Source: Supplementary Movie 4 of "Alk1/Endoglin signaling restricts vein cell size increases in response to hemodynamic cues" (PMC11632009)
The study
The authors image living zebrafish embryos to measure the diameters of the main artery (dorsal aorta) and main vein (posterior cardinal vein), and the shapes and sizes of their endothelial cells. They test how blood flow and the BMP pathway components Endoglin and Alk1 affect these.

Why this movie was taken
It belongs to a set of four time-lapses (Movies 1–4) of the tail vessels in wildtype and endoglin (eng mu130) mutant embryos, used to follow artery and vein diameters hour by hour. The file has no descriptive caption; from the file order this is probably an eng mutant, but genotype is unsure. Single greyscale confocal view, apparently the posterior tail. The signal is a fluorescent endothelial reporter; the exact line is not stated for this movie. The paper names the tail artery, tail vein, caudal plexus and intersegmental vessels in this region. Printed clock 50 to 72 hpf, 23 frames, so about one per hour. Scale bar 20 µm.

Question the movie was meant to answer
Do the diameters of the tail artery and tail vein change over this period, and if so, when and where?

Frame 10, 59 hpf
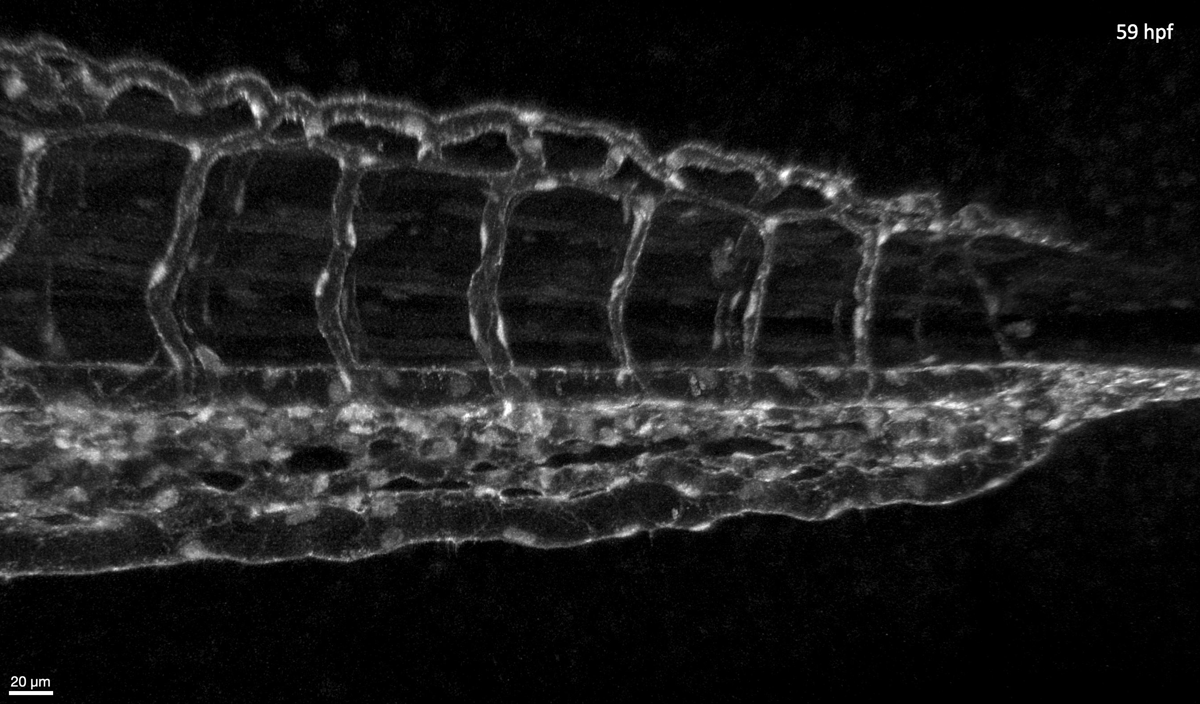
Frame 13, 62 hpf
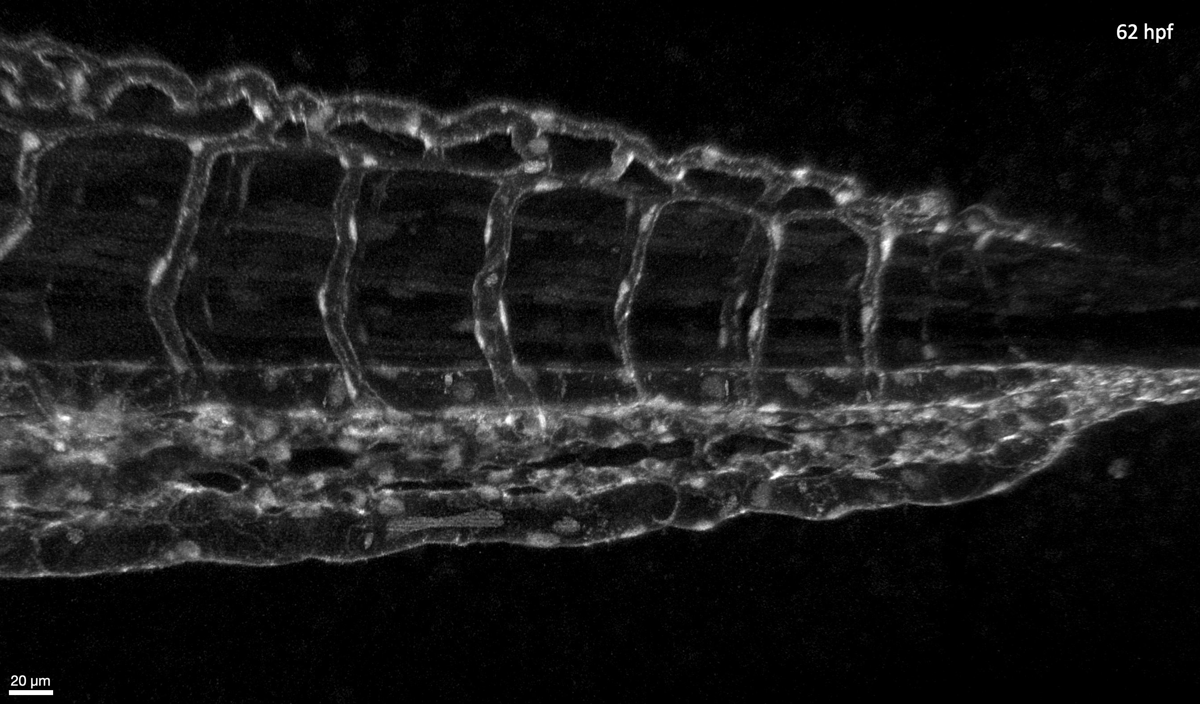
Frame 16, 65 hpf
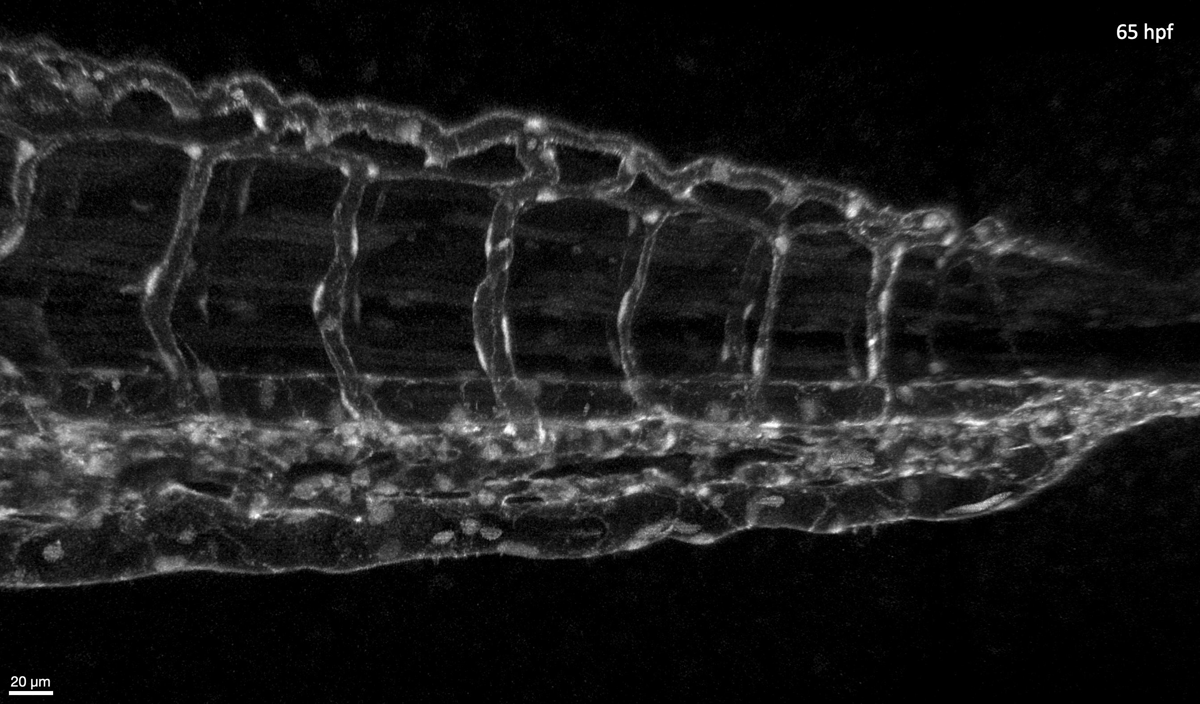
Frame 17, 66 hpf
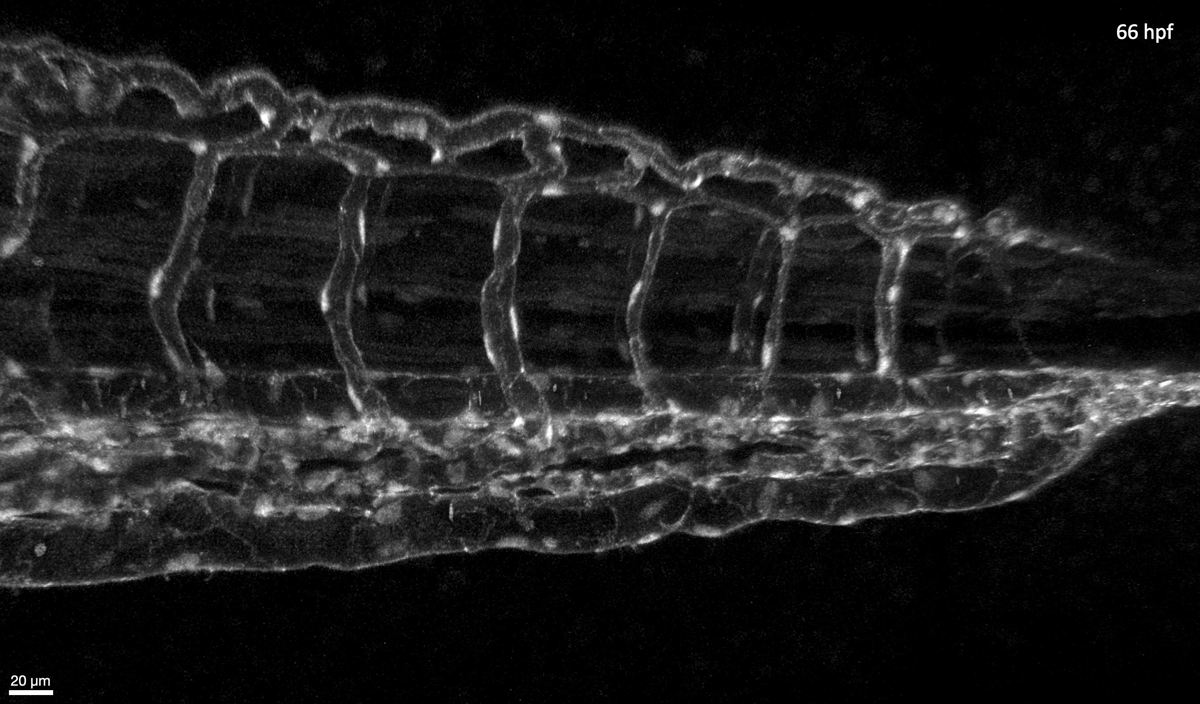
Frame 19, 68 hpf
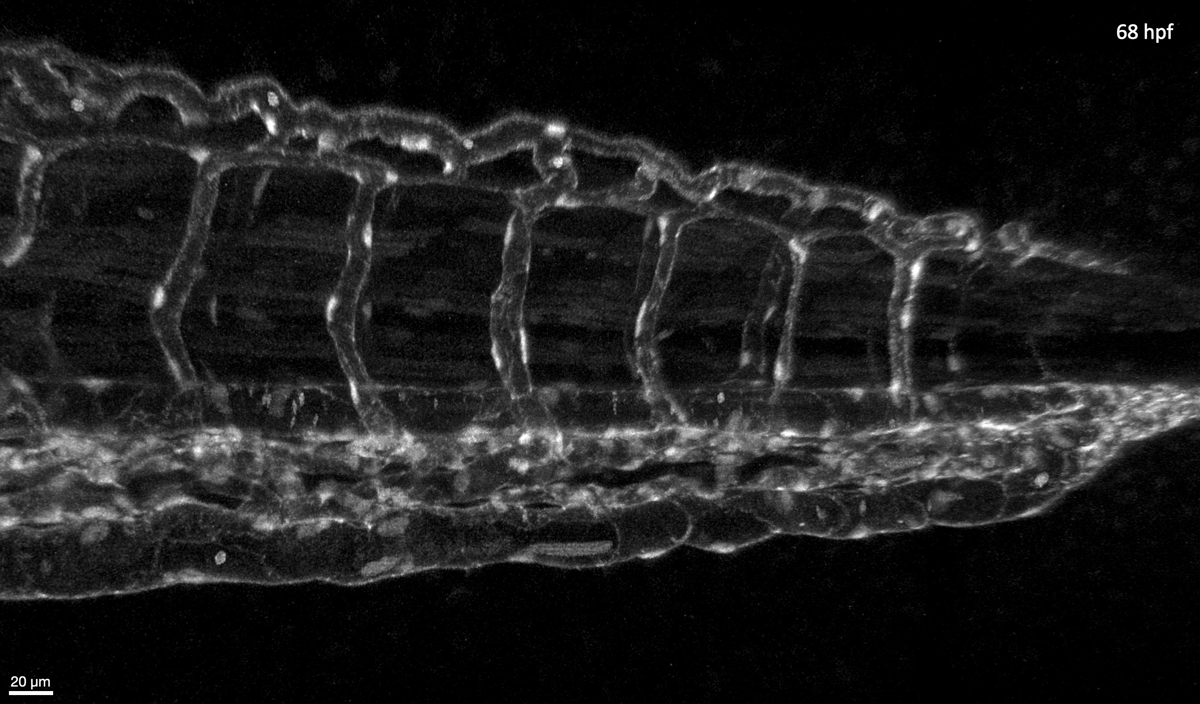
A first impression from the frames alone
The artery stays near 16 µm for about nine hours, then widens together along its length. Frames: the two walls stay about 16 µm apart until 59 hpf, then separate to about 17 (62 hpf), 18.5 (65) and 19-20 µm (67-69), with a slight fall to 18-19 µm by 72. Established: wildtype dorsal aorta narrows over 48-72 hpf, and Endoglin loss reverses this in other work. Inference: the defect may not be slow drift from 50 hpf. The artery may hold its bore and then fail at a distinct stage, when load or cell growth outruns the wall's control. Widening at all sites suggests a vessel-wide cause such as pressure, flow or cell spreading, rather than arrival of cells at one point. Genotype is unconfirmed and this is one embryo.

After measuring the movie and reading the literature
Mutant tail artery holds steady, then widens
In one zebrafish embryo that very probably lacks Endoglin, the tail artery kept a near-constant width from 52 to about 59 hours of age and then widened by about a fifth along most of its visible length, a change the authors already plot and attribute to extra blood flow.

The tail artery in this single embryo does roughly what the first reader says. It is 14.8 µm wide at 50 hpf, steps to 16.2 by 52, stays at 15.5-16.2 until 59, reaches 19.0 at 67 and settles to 17.7 at 72. The slope is -0.02 µm per hour over 52-59 hpf and +0.38 over 59-67, and 21 of 22 blocks along the vessel gain width. The break is at 58.75 hpf, or 59.0 when each frame's lower wall is traced independently, with a softer corner. Only 15 of 22 blocks break within 57-62 hpf, and the posterior third drifts earlier, so 'together' is approximate. The tail elongates by 10%, but its dorsal height is nearly constant, so magnification does not explain the gain.

Of the four movies, two widen (2 and 4) and two narrow (1 and 3). The paper says wildtype vessels narrow and eng mutants dilate, so this is very probably a mutant posterior tail. The plateau is not general: 0 of 3 other movies repeat the flat-then-widen shape, and Movie 2 climbs from 50 hpf.

The paper already reports this. Its text places posterior artery divergence at about 60 hpf, and Fig. 5c draws an early step, a shallow near-plateau, a small rise and a late fall for four mutant movies. This embryo is an example with a sharper corner than the mean.

Cause is not tested by the movie. The authors argue that the vein enlarges first and extra flow then widens the artery. Their transplants support it, since mutant artery cells are normal in size in a wildtype host, as does the shrinkage of the tail artery when flow is lowered. My own check of the order does not add support: the front half of the vein stays flat until 57-59 hpf, like the artery, and the early rise of the rear half reverses when traced backwards. In Movie 2 the artery rises before the vein turns. The reader's suggestion of a vessel-wide cause such as flow fits the authors' view; the suggestion of a wall that fails by itself is less likely but not excluded. Nor is a change of lumen shape at constant area, because only projections are available.

The nearest earlier work I opened, PMC11392406, gives opposite trends between 48 and 72 hpf without an onset; Sugden 2017 could not be opened. What is left is a weak lead: 3 of 4 movies turn near 59-60 hpf, up in this one and down in two, but local break hours scatter widely and Movie 2 disagrees. The finding is real, published and of low interest.

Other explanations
1) The artery's own wall control fails at a distinct stage (reader's reading): about 15%. For: turn near 59 hpf; vein lead not demonstrated here; Movie 2's artery rises before its vein. Against: 0 of 3 other movies show the plateau-then-widen shape, group means are gradual, and transplanted mutant artery cells are normal in size. 2) Change of lumen shape at constant area: about 10%. For: only projections; PMC11392406 describes dorsal flattening. Against: opposite directions in mutant-like and wildtype-like movies; not testable further. 3) Drift, focus, bleaching, magnification or tracing error: under 5%; the same tracer finds narrowing in 2 of 3 other movies, and all four tails elongate whichever way the artery goes. 4) Recovery after mounting in agarose with tricaine: plausible for the 50-52 hpf rise, as tricaine at a higher dose narrows the tail artery; about 5% for the rise after 59. Untested.

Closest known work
Nearest: PMC11632009 (source, opened): same animals and measurement, reports and plots the finding; what is left is only a break hour for one embryo. PMC11392406 (opened at passages): wildtype aorta narrows and Endoglin-deficient aorta widens between 48 and 72 hpf; two time points, no onset. PMC10110397 (opened at passages): larger aorta and cardinal vein in eng mu130, citing Sugden 2017 for loss of narrowing over 52-100 hpf; no hourly series seen. PMC5455977 (Sugden 2017): could not be opened. PMC12848307 (opened at passages): constriction of intersegmental vessels, different vessels. PMC9251365 (opened at passages): flow and vessel dimensions at daily steps, no hourly onset seen.

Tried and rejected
Vein-leads-artery in this embryo: withdrawn, because the early rise depends on tracing direction and only the rear half shows it. A 2% figure for tail elongation in the first draft: wrong, it is 10%. First unconstrained tracing jumped walls in main frames 13-15 and late Movie 3 frames; replaced. Movie 3 values at 69-72 hpf remain unreliable in both tracings. Steady widening over 52-67 hpf: rejected for this embryo, less strongly without frame-to-frame anchoring, where the noise simulation was not repeated. Vein tracing in Movies 1 and 3: not done.

